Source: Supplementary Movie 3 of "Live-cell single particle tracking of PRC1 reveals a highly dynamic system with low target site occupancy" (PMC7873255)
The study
The authors use single particle tracking in live mouse embryonic stem cells to measure how the gene-repressing complex PRC1 moves and binds chromatin. They compare its subunits with reference proteins carrying the same tag.

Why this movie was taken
It is example raw data for one reference protein, HaloTag fused only to three SV40 nuclear localisation signals (HaloTag-3xNLS), stably expressed from a randomly integrated plasmid. HaloTag is labelled with the photoactivatable dye PA-JF549; a bright spot is fluorescence from activated dye, and activation is kept low so that few molecules are visible at once. Single greyscale panel, HILO illumination with continuous 405 nm (activation) and 561 nm (excitation) light, 15 ms exposure, about 67 frames per second. The view is cropped to a region containing cells, and the movie is shortened to 2000 frames, half the usual length. The printed clock runs from 0.00 to 30.90 s after the start of acquisition. Scale bar 5 µm. No tracks are drawn.

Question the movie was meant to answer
How do individual molecules of this reference protein behave in living cells, in position and from frame to frame?

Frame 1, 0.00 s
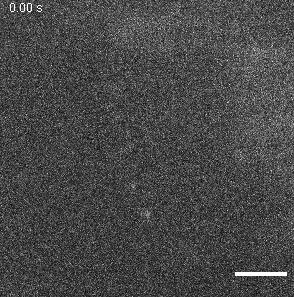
The system is the nucleus of living mouse embryonic stem cells, seen through a protein made to have as little business there as possible. HaloTag is a bacterial-derived enzyme of about 33 kDa that covalently holds the PA-JF549 dye. Its three SV40 signals are normally recognised by importin-α/β, which carries cargo through nuclear pores until RanGTP releases it inside. With no chromatin-binding domain, the protein should wander through the nucleoplasm, hindered mainly by crowding and perhaps by brief charge contacts between its basic NLSs and nucleic acids. It therefore offers a freely moving baseline against which PRC1 binding can be judged. At around 10 µm²/s, a plausible value for such a small protein, a molecule would move most of a micrometre per 15 ms exposure, so free molecules should smear and jump, while bound ones should stay sharp and in place.

At the start, nearly all the tagged molecules are dark. Two faint spots stand out in the lower centre, probably single activated molecules; the broader, about 1 µm across, could be smeared by motion or out of focus. The diffuse glow at the right and top probably marks cells, from autofluorescence or out-of-focus dye, but nuclear borders are not resolved. One frame cannot yet separate moving from bound molecules.

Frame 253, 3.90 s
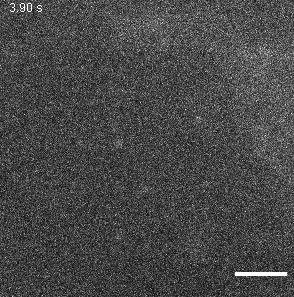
Most HaloTag-3xNLS molecules pass quickly through the focal plane, but a few already hold still for tenths of a second. The two molecules seen at the start are gone by about 0.3 s, and most later ones appear in only one or two views 60 ms apart. This fits a protein without a lasting chromatin partner: at the diffusion rate guessed earlier, it would cross a focal layer about 1 µm thick in some 50 ms.

The exceptions are clear. Between 0.93 and 1.24 s a molecule in the dim area left of the right-hand glow stays within about 0.1 µm in nearly every view, and between 1.11 and 1.36 s another, beside the glow, stays within about 0.2 µm. A free molecule would have moved more than 1 µm in each step. Charge contacts of the NLSs, crowding or surface sticking could hold them; release, bleaching or loss of focus could end the sightings. From 3.34 to 3.84 s a signal lower down also returns several times within about 0.4 µm, perhaps one molecule going in and out of focus, or successive visitors.

The glow barely changes, yet molecules also appear well outside it, so it is a poorer guide to cell position than I suggested. A faint spot below the top glow, steady only when many views are averaged, is probably background.

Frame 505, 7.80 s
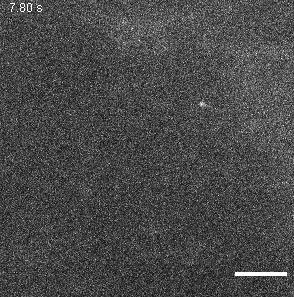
The HaloTag-3xNLS pool stays sparse and mostly mobile, with two molecules that pause. Between 5.51 and 5.94 s a signal near the top glow appears in most views within about 0.6 µm, much less than free diffusion would allow in that time. Between 6.07 and 6.19 s another, farther left, stays within about 0.1 µm, then lies about 0.7 µm away at 6.25 s and is lost. If that is one molecule, a brief contact ended by release, though a new visitor could look the same. Neither hold lasts as a stably chromatin-bound protein's should.

At 7.18 s a signal beside the right-hand glow is drawn out over roughly 1.5 µm, with a brighter end. Its dimmer end lies where a molecule was already visible at 7.12 s, so two neighbouring molecules are likelier than one molecule smeared during the exposure.

Around it, compact signals at 6.50 and 7.80 s lie within about 2 µm, but the place is empty in several views between, so successive molecules are likely. The sharper signal at 7.80 s, with its short tail, may be a molecule briefly slowed, but one exposure cannot show binding.

Turnover remains fast elsewhere. Fewer molecules appear from about 5 s on, often none in a view, as sparse random activation allows.

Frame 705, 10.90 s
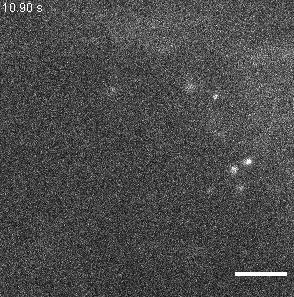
HaloTag-3xNLS molecules keep exchanging in the focal plane, but some now pause for up to about a third of a second. Between 8.36 and 8.60 s a molecule beside the right-hand glow stays within about 0.3 µm in every view. Between 9.84 and 10.15 s another, in the dim area to the lower left, also stays within about 0.3 µm in every view, and a signal is back there at 10.46 s. A third in the main group holds within about 0.2 µm for most of 9.84 to 10.03 s. Free molecules should have moved a micrometre or more per step, so transient charge contacts, crowding or sticking probably held these. By contrast, compact signals only 0.4 µm apart at 9.85 and 10.40 s are separated by several empty views, so they are probably two molecules passing the same place.

Sharp spots coexist with smears about 1 µm wide, so apparent mobility varies, although focus also contributes. Most signals fall within a region about 7 by 10 µm beside and partly over the right-hand glow, plausibly a single nucleus.

By 10.90 s about six signals are visible, two of them bright neighbours, against one clear signal half a second earlier. This is probably chance variation in sparse activation, not a change in the cells.

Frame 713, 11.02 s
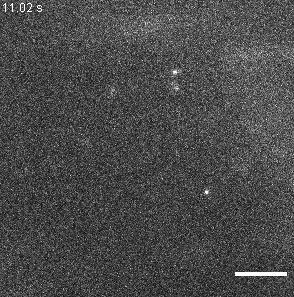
The HaloTag-3xNLS population looks mixed at this finer spacing: most molecules come and go within tens of milliseconds, but one or two hold position briefly. At 60 ms spacing, a molecule moving at about 10 µm²/s should shift by some 1.5 µm. Yet one of the bright neighbours moves only about 0.3 µm before it is gone at 11.02 s, and a faint lower signal stays within roughly 0.3 µm and then sharpens, perhaps one molecule coming into focus. Weak charge contacts or crowding could slow them; surface sticking or successive molecules remain possible. In other single-particle work, free Halo-3xNLS was overwhelmingly unbound, and motion blur inflated its apparently bound fraction about twofold, because smeared fast molecules are harder to detect (PMC5809147).

The faint signal to the left of the main group also stays within about 0.1 µm, but it is no evidence of a hold: a faint body has marked that place since the first seconds and only brightened over the last second. It is more likely autofluorescence or stuck material.

The rest fits fast diffusion: the second bright neighbour is lost from its place within 60 ms, and a streak over 1 µm long at 10.96 s precedes two spots 1.5 µm apart, which could be two molecules separating.

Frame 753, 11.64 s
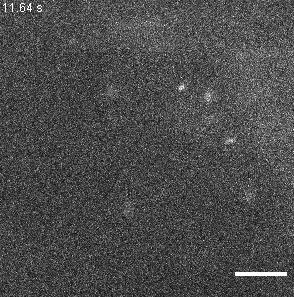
One HaloTag-3xNLS molecule is now caught in a short, clear hold amid fast exchange. The lower molecule stays bright and within about 0.3 µm in all four views from 11.02 to 11.21 s, then is lost by 11.27 s through bleaching, release or loss of focus. Successive free molecules would hardly land there each time. The place is also within about 0.7 µm of where signals kept returning at 3.3 to 3.8 s, so something local, such as crowding, a small compartment or a sticky surface, may favour it; nonspecific NLS contacts with nucleic acids are another possibility.

The faint signal left of the main group stays within about 0.2 µm throughout, as it has since early in the movie. It is broad and dim and has lasted many seconds, which fits a background body near focus better than a chromatin-held molecule.

Another faint signal stays within about 0.6 µm from 11.33 to 11.64 s, sharpening at 11.58 s before it blurs, perhaps a hindered molecule passing through focus. Most others still turn over fast beside the right-hand glow: a smear nearly 2 µm long at 11.21 s is gone by the next view.

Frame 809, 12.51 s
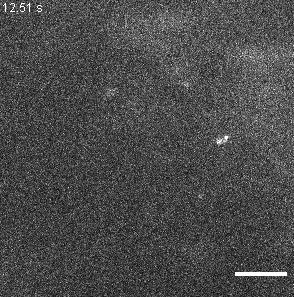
HaloTag-3xNLS molecules keep exchanging quickly: about seven signals are visible at 11.95 s, but only a few at 12.51 s. One exception lies low beside the band, where a signal stays within about 0.4 µm in most views from 11.70 to 12.01 s and is gone by 12.07 s, a hold of about 0.3 s.

Most other molecules lie along an oblique band beside the right-hand glow, and two zones within it, each about 1 µm across, show a signal in most views. Free diffusion at 10 µm²/s would move a molecule about 1.5 µm in 60 ms, so the zones could contain molecules slowed by crowding or weak charge contacts, or be visited by successive ones. The wider scatter of positions than chromatin-linked motion would allow makes stable binding unlikely. The bright doublet at 12.51 s, with parts about 0.8 µm apart, could be one molecule moving during the exposure or two neighbours.

The faint signal on the left stays within about 0.2 µm throughout. Its broad, dim appearance over many seconds of continuous excitation again makes an out-of-focus stuck cluster or autofluorescent body likelier than a molecule on chromatin.

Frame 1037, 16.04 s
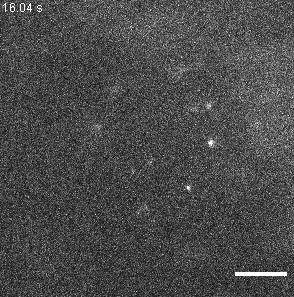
One HaloTag-3xNLS signal now behaves as if shut in a small compartment. Low on the right, apart from the band beside the right-hand glow, it appears at 12.81 s and is seen in most views until 14.24 s, alternately sharp and smeared. It steps by up to about 1.8 µm in 60 ms, yet remains in an area about 2 µm across, and its displacement is no larger after 0.3 s than after 60 ms. That is too mobile for chromatin binding and fits a fast molecule turned back by barriers, perhaps in a nuclear lobe or cytoplasmic pocket. A second spot nearby at 13.37 s means more than one molecule may contribute.

Farther left, about where a molecule held at 11.0 to 11.2 s, signals recur within roughly 1 µm between 14.18 and 15.41 s, as one intermittently focused molecule or several visitors.

In the band, exchange stays fast: the doublet is gone by 13.13 s, and no clear molecule is present at 13.68 s. At 16.04 s three clear molecules and several fainter signals are visible, probably because activation and entry into focus are random.

The faint left signal keeps its place but dims over several seconds. A broad patch nearer the top glow emerged at about 12 s and has brightened gradually. A single dye switches in steps, so clusters or autofluorescent bodies moving slowly through focus fit better than bound molecules.

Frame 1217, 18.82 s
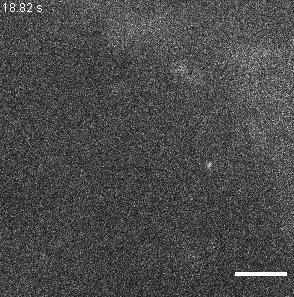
A HaloTag-3xNLS molecule appears to be held and then let go, after which the pool falls quiet. The brightest molecule in the band at 16.04 s stays within about 0.3 µm until 16.16 s. A signal then lies about 1.1 µm away at 16.22 s and about 2.2 µm away by 16.40 s. If it is one molecule, its hold of at least 0.1 s ended by release rather than bleaching, as expected of a weak contact; a passing neighbour remains possible. Bright molecules at 16.53 and 16.65 s leave their places within one or two views.

From about 17 s the band holds few clear signals until a single molecule appears at 18.82 s, probably a new one. Sparse random activation could produce such a lull. Gradual bleaching of the activatable pool is also possible, but this stretch cannot show it. A compact signal about 2 µm from the upper patch at 17.89 s is gone by the next view, as expected of a passing molecule.

The upper patch keeps its place within a few tenths of a micrometre, dims at about 17.2 s and brightens again. Such gradual changes over several seconds favour an autofluorescent body or cluster moving slowly through focus over a single bound molecule.

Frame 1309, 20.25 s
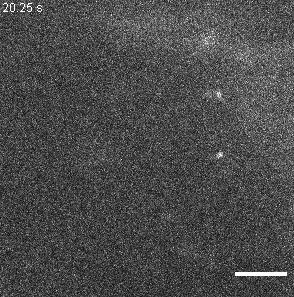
The quiet spell ends, and one HaloTag-3xNLS molecule can plausibly be followed across the band. The molecule present at 18.82 s stays within about 0.3 µm until 18.94 s and is gone by the next view, another brief hold. The band then stays nearly empty until 19.62 s, so the pool had not simply run out of molecules to activate.

From 19.62 to 20.18 s a bright signal, usually alone in the band, appears in every view and moves by about 0.5 to 2.1 µm per 60 ms, ending about 5 µm from its start. If it is one molecule, its steps suggest very roughly 6 µm²/s, and its spread keeps growing with time, as unconfined diffusion should. Chromatin attachment is excluded on that reading. A second spot lies beside it at 19.68 s, so identities could have been exchanged, and remaining in focus for over half a second is lucky for a free molecule.

The upper patch holds its place until about 19.1 s, then is absent. It lasted some 7 s in all. Its slow changes in brightness still suggest a body or cluster that moved out of focus or faded, rather than a single bound molecule.

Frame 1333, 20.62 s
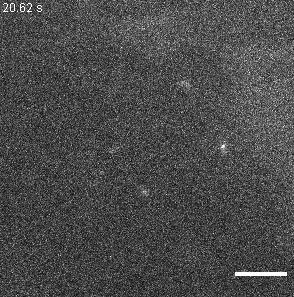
The HaloTag-3xNLS pool continues to show wandering molecules that can plausibly be followed. Beside the right-hand glow, two signals appear in nearly every view over 0.37 s. The upper one shifts by about 0.3 to 1.8 µm per 60 ms and ends roughly 3.5 µm from its start; the lower one takes smaller steps, up to 1.3 µm, and remains within about 1.5 µm. If each is one molecule, these steps suggest very rough diffusion rates of 6 and 2.5 µm²/s, too fast for chromatin attachment. The upper value resembles that of the molecule followed just before. Both alternate between sharp and blurred, probably through changing speed and focus. Successive molecules remain possible, because free ones should leave focus quickly.

To the left, several signals appear by 20.56 s; one stays within about 0.2 µm until 20.62 s, perhaps briefly slowed.

The upper patch does not return to its place. Another faint signal, about 4 µm from it at the edge of the top glow, recurs within about 0.2 µm until 20.50 s; being elsewhere and brief, it is probably a different, slowed or out-of-focus molecule.

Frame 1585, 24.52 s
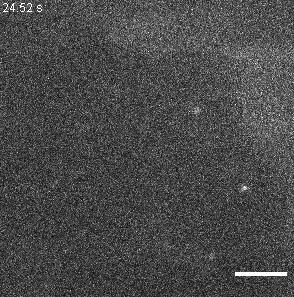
HaloTag-3xNLS shows both wandering and holding in this stretch. The two wanderers seem to last beyond 20.62 s, the lower to about 21.05 s and the upper to about 21.23 s. The lower covers only about 1.6 µm in 0.8 s, and its displacement is no larger after a third of a second than after 60 ms. It may be confined or slowed rather than freely diffusing, although successive visitors to one place could look similar.

The band is then mostly empty, apart from single molecules such as those at 21.73 and 21.79 s. From 23.58 to 23.83 s a bright molecule at its upper end stays within about 0.6 µm for a quarter of a second, well below free diffusion, and is gone by 23.90 s. The two at 24.52 s are probably new.

Low on the right, a compact signal emerges from about 21 s and stays within about 0.3 µm to 24.52 s. It brightens gradually until about 23.5 s and then fades gradually. A single dye is on or off, so the slow rise and fall suggest something nearly immobile passing slowly through focus, such as stuck protein, a cluster or an autofluorescent body. A molecule on chromatin that drifts in depth is less likely but possible.

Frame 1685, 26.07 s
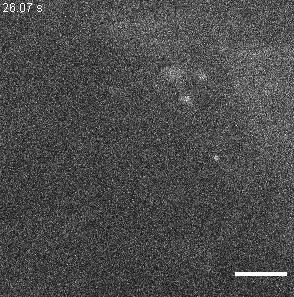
The HaloTag-3xNLS pool keeps exchanging freely, while the immobile signal low on the right fades out. It is seen at its place until 25.26 s, is hardly visible in single views after that, and has no measurable brightness by about 26.3 s. The decline continues for more than two seconds from its peak near 23.5 s. A single dye bleaching or releasing would switch off in one step, so a body or cluster leaving focus or bleaching gradually fits better.

Beside the right-hand glow, both clear molecules of 24.52 s have left their places by 24.77 s. A pair nearly 2 µm apart then appears and is gone by 25.02 s. A bright molecule farther left moves about 0.8 µm in the view before 25.75 s, then 0.5 µm, and is gone by 25.87 s, so turnover remains fast.

Between the glows, one molecule is plausibly slowed. A compact signal appears in every view from 25.75 to 26.07 s, with steps of about 0.3 to 0.8 µm, all within about 0.8 µm. If it is one molecule, it diffuses at very roughly 1 µm²/s, slower than the free pool but too fast for stable chromatin attachment. A neighbour spreads over 1 µm at 26.07 s and may be leaving focus.

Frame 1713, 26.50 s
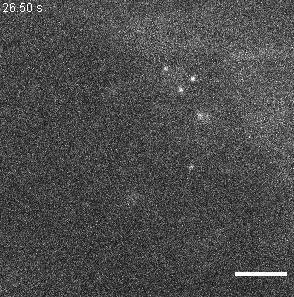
The HaloTag-3xNLS pool now shows the contrast within it more clearly: fast exchange beside a few molecules that may be slowed. The compact signal low in the band stays within about 0.25 µm from 26.07 to 26.19 s while fading, as a briefly held molecule would. It is lost by 26.25 s, but a bright signal near the same place at 26.44 s, gone at 26.50 s, could be that molecule refocused or a new visitor.

Between the glows, an upper signal recurs in most views within about 1 µm, with steps of roughly 0.4 to 0.8 µm. If it is one molecule, it diffuses very roughly at 1 µm²/s, too fast for stable chromatin attachment and slower than the free pool. A neighbour moves up to 1.5 µm per 60 ms while blurred, as expected of a freer molecule.

Farther left, a sharp spot at 26.13 s is replaced by a smear about 0.6 µm away, perhaps one molecule speeding up or leaving focus. By 26.50 s four compact signals are visible, at least some of them newcomers.

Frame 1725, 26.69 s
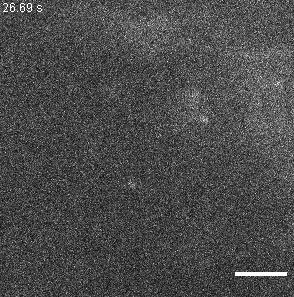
The HaloTag-3xNLS molecules keep wandering and none clearly stays bound, but several now appear to move more slowly than my early 10 µm²/s guess. In the band beside the right-hand glow, one signal recurs in every view with steps of about 0.7 to 1 µm per 60 ms. If it is one molecule, it diffuses very roughly at 3 µm²/s, too fast for chromatin attachment. Another, farther left, shifts about 1.4 µm overall, turning from a blur into a streak and then a sharper spot, probably as its speed and focus change. Slower molecules stay in focus longer, so those that can be followed underrepresent the free pool.

The lowest spot in the band moves about 0.8 µm, then only 0.15 µm by 26.63 s, and is gone at 26.69 s. That could be a momentary pause, but two views cannot show binding. The three compact upper signals have counterparts 0.6 to 1 µm away at 26.56 s, though identities are uncertain. By 26.69 s only a blur about 1.5 µm wide remains there, consistent with departure from focus or bleaching.

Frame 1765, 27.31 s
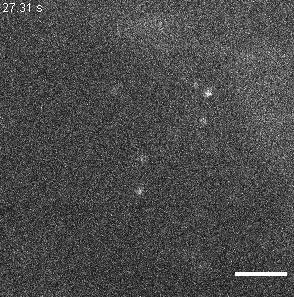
Another HaloTag-3xNLS molecule gives a clear example of a brief hold, while most others keep exchanging. Between the glows, the upper part of a doublet at 26.81 s is matched within about 0.3 µm by a bright, compact spot in each of the next three views, to 27.00 s; the site is empty by 27.05 s. At the roughly 3 µm²/s I estimated for wanderers, a molecule would typically move about 0.9 µm in 60 ms and 1.2 µm in 120 ms, so transient charge contacts or crowding could have held this one for about 0.2 s. That is similar to the holds seen earlier in the movie. Release, loss of focus or bleaching could have ended the sighting, and successive visitors cannot be excluded.

Just below, another signal appears in every view from 27.12 to 27.31 s with steps of about 0.3 to 0.9 µm, perhaps a slowed molecule wandering within about a micrometre. In the lower group, two signals at 27.12 s are lost by 27.18 s and two appear up to 1 µm away by 27.31 s, either refocused molecules or newcomers.

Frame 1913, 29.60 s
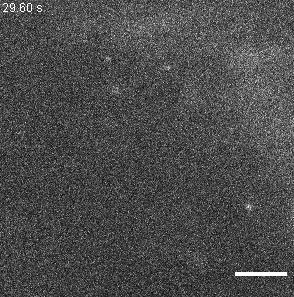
The HaloTag-3xNLS pool returns to fast exchange, apart from one slow wanderer. The brief hold of 26.8 to 27.0 s does not recur at its site. The signal nearest the middle at 27.31 s is present in each view to 27.73 s, with steps of about 0.3 to 0.5 µm. If it is one molecule, it moves at very roughly 0.6 µm²/s, so it is hindered yet not fixed as a stably bound one should be; by 28.05 s it is gone. Most other signals of 27.31 s leave their places within a few views.

The bright, sharp molecule at 28.48 s follows empty views and is probably new. By 28.85 s it is lost or replaced by fainter signals, and a few more come and go near 29.1 to 29.2 s. A sharp molecule low on the right may arrive in steps of about 1.8 and 0.3 µm between 29.46 and 29.60 s, as a mobile one would.

One broad, faint signal below the top glow persists within about 0.3 µm throughout. This is the faint left body followed since the start of the movie, again brighter after a dim spell near 20 s. Such constancy of place over half a minute makes background far likelier than a chromatin-held molecule.

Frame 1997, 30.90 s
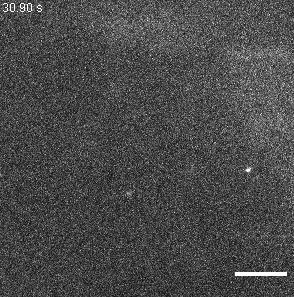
The HaloTag-3xNLS pool ends the movie sparse and mostly mobile, with one hindered molecule in good view. The sharp molecule low on the right at 29.60 s has left its place by 29.85 s, and no clear mobile molecule is visible at 30.03 s. Below the right-hand glow, a signal then appears in nearly every view from 30.15 to 30.90 s, with steps of about 0.1 to 0.8 µm, and stays within an area about 1.2 µm across. If it is one molecule, as so many closely spaced sightings suggest, its steps give very roughly 1 µm²/s, and its displacement stops growing after about 0.2 s. It is too mobile for lasting chromatin attachment but slower or more confined than the free pool, through crowding, repeated weak contacts or a small compartment. Successive visitors are possible but less likely.

Farther left, signals at 30.22, 30.46 and 30.90 s lie about 2 µm or more apart, as free or different molecules would.

The faint body below the top glow again keeps its place while varying in brightness, as it has from the beginning; steady background remains likelier than binding. Overall, the reference protein mostly moves freely, with brief holds and some hindered wandering.

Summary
HaloTag-3xNLS carries import signals but no chromatin-binding domain. Importins should deliver it to the nucleus, where it should mainly diffuse; the movie does not show import or nuclear borders. Activation, bleaching and escape from focus kept the visible pool sparse, at zero to about nine signals per view. The two molecules at 0.00 s were gone by about 0.3 s, and most later ones left their places within 60 ms. Lulls from about 5 to 8 s and 17 to 19.6 s both ended, so the activatable pool was not exhausted. A few molecules paused for about 0.1 to 0.3 s, for example at 0.93–1.24, 9.84–10.15, 11.02–11.21 and 26.81–27.00 s, and one seemed to move off again after 16.16 s. Others wandered, at very roughly 1 to 6 µm²/s, or stayed within an area 1 to 2 µm across. Three signals that stayed in place for seconds changed gradually in brightness and are more likely background or stuck material. The pool was still sparse and mostly mobile at 30.90 s.

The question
The movie answers it well in outline. Most molecules appear for one or two views 60 ms apart and do not keep their place. Leaving out the three persistent bodies and subtracting chance, only about one sighting in eight has a counterpart within 0.4 µm in the next view, and about four in ten within 2 µm. The longest unbroken hold within 0.3 µm steps is about 0.3 s. In the companion movie of H2B-HaloTag (Supplementary Movie 2), about half of sightings are matched within 0.3 µm, and some spots stay for 1 to over 5 s. A dye can therefore last much longer than most sightings here, so motion out of place or focus, rather than bleaching, probably ends most of them. One plausible single molecule crossed about 5 µm from 19.62 to 20.18 s, at very roughly 6 µm²/s. The views I had were 60 ms apart, so I cannot secure identities, diffusion rates or a bound fraction; linking every 15 ms frame over many cells would be needed. In other work, free Halo-3xNLS was overwhelmingly unbound, and motion blur overestimated its small bound fraction about twofold (PMC5809147).

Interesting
First, a minority is briefly held. The basic NLSs might touch nucleic acids, importin binding might slow the protein, or crowding or a surface might trap it. I am fairly confident that holds occur but unsure of the cause. Tracking at full frame rate, with fewer or mutated NLSs and fixed-cell controls, would test this.

Second, some molecules look confined rather than slow. A signal low on the right moved up to 1.8 µm per 60 ms from 12.81 to 14.24 s yet stayed within about 2 µm, in an area otherwise nearly empty. In the dim area left of the band, sightings also returned repeatedly to one place about 1 µm across, far more often than to its surroundings. Small compartments, such as nuclear lobes or cytoplasmic pockets, could do this. My confidence is moderate. Membrane, lamin and DNA markers would show what the boundaries are.

Third, molecules lie in a narrow band beside the right-hand glow, with a dimmer field to its lower left, and are rare within the glow's brightest part. The band may be the nucleus in focus, and the glow another cell or out-of-focus cytoplasm. I am confident of the pattern but unsure of its cause; the same markers would test it.

Fourth, a faint body below the top glow kept its place all movie, another nearer that glow lasted from about 12 to 19 s, and one low on the right rose and fell from about 21 to 26 s. Bodies or clusters moving slowly through focus are likelier than single bound molecules. Undyed cells and dyed cells without HaloTag could separate these.

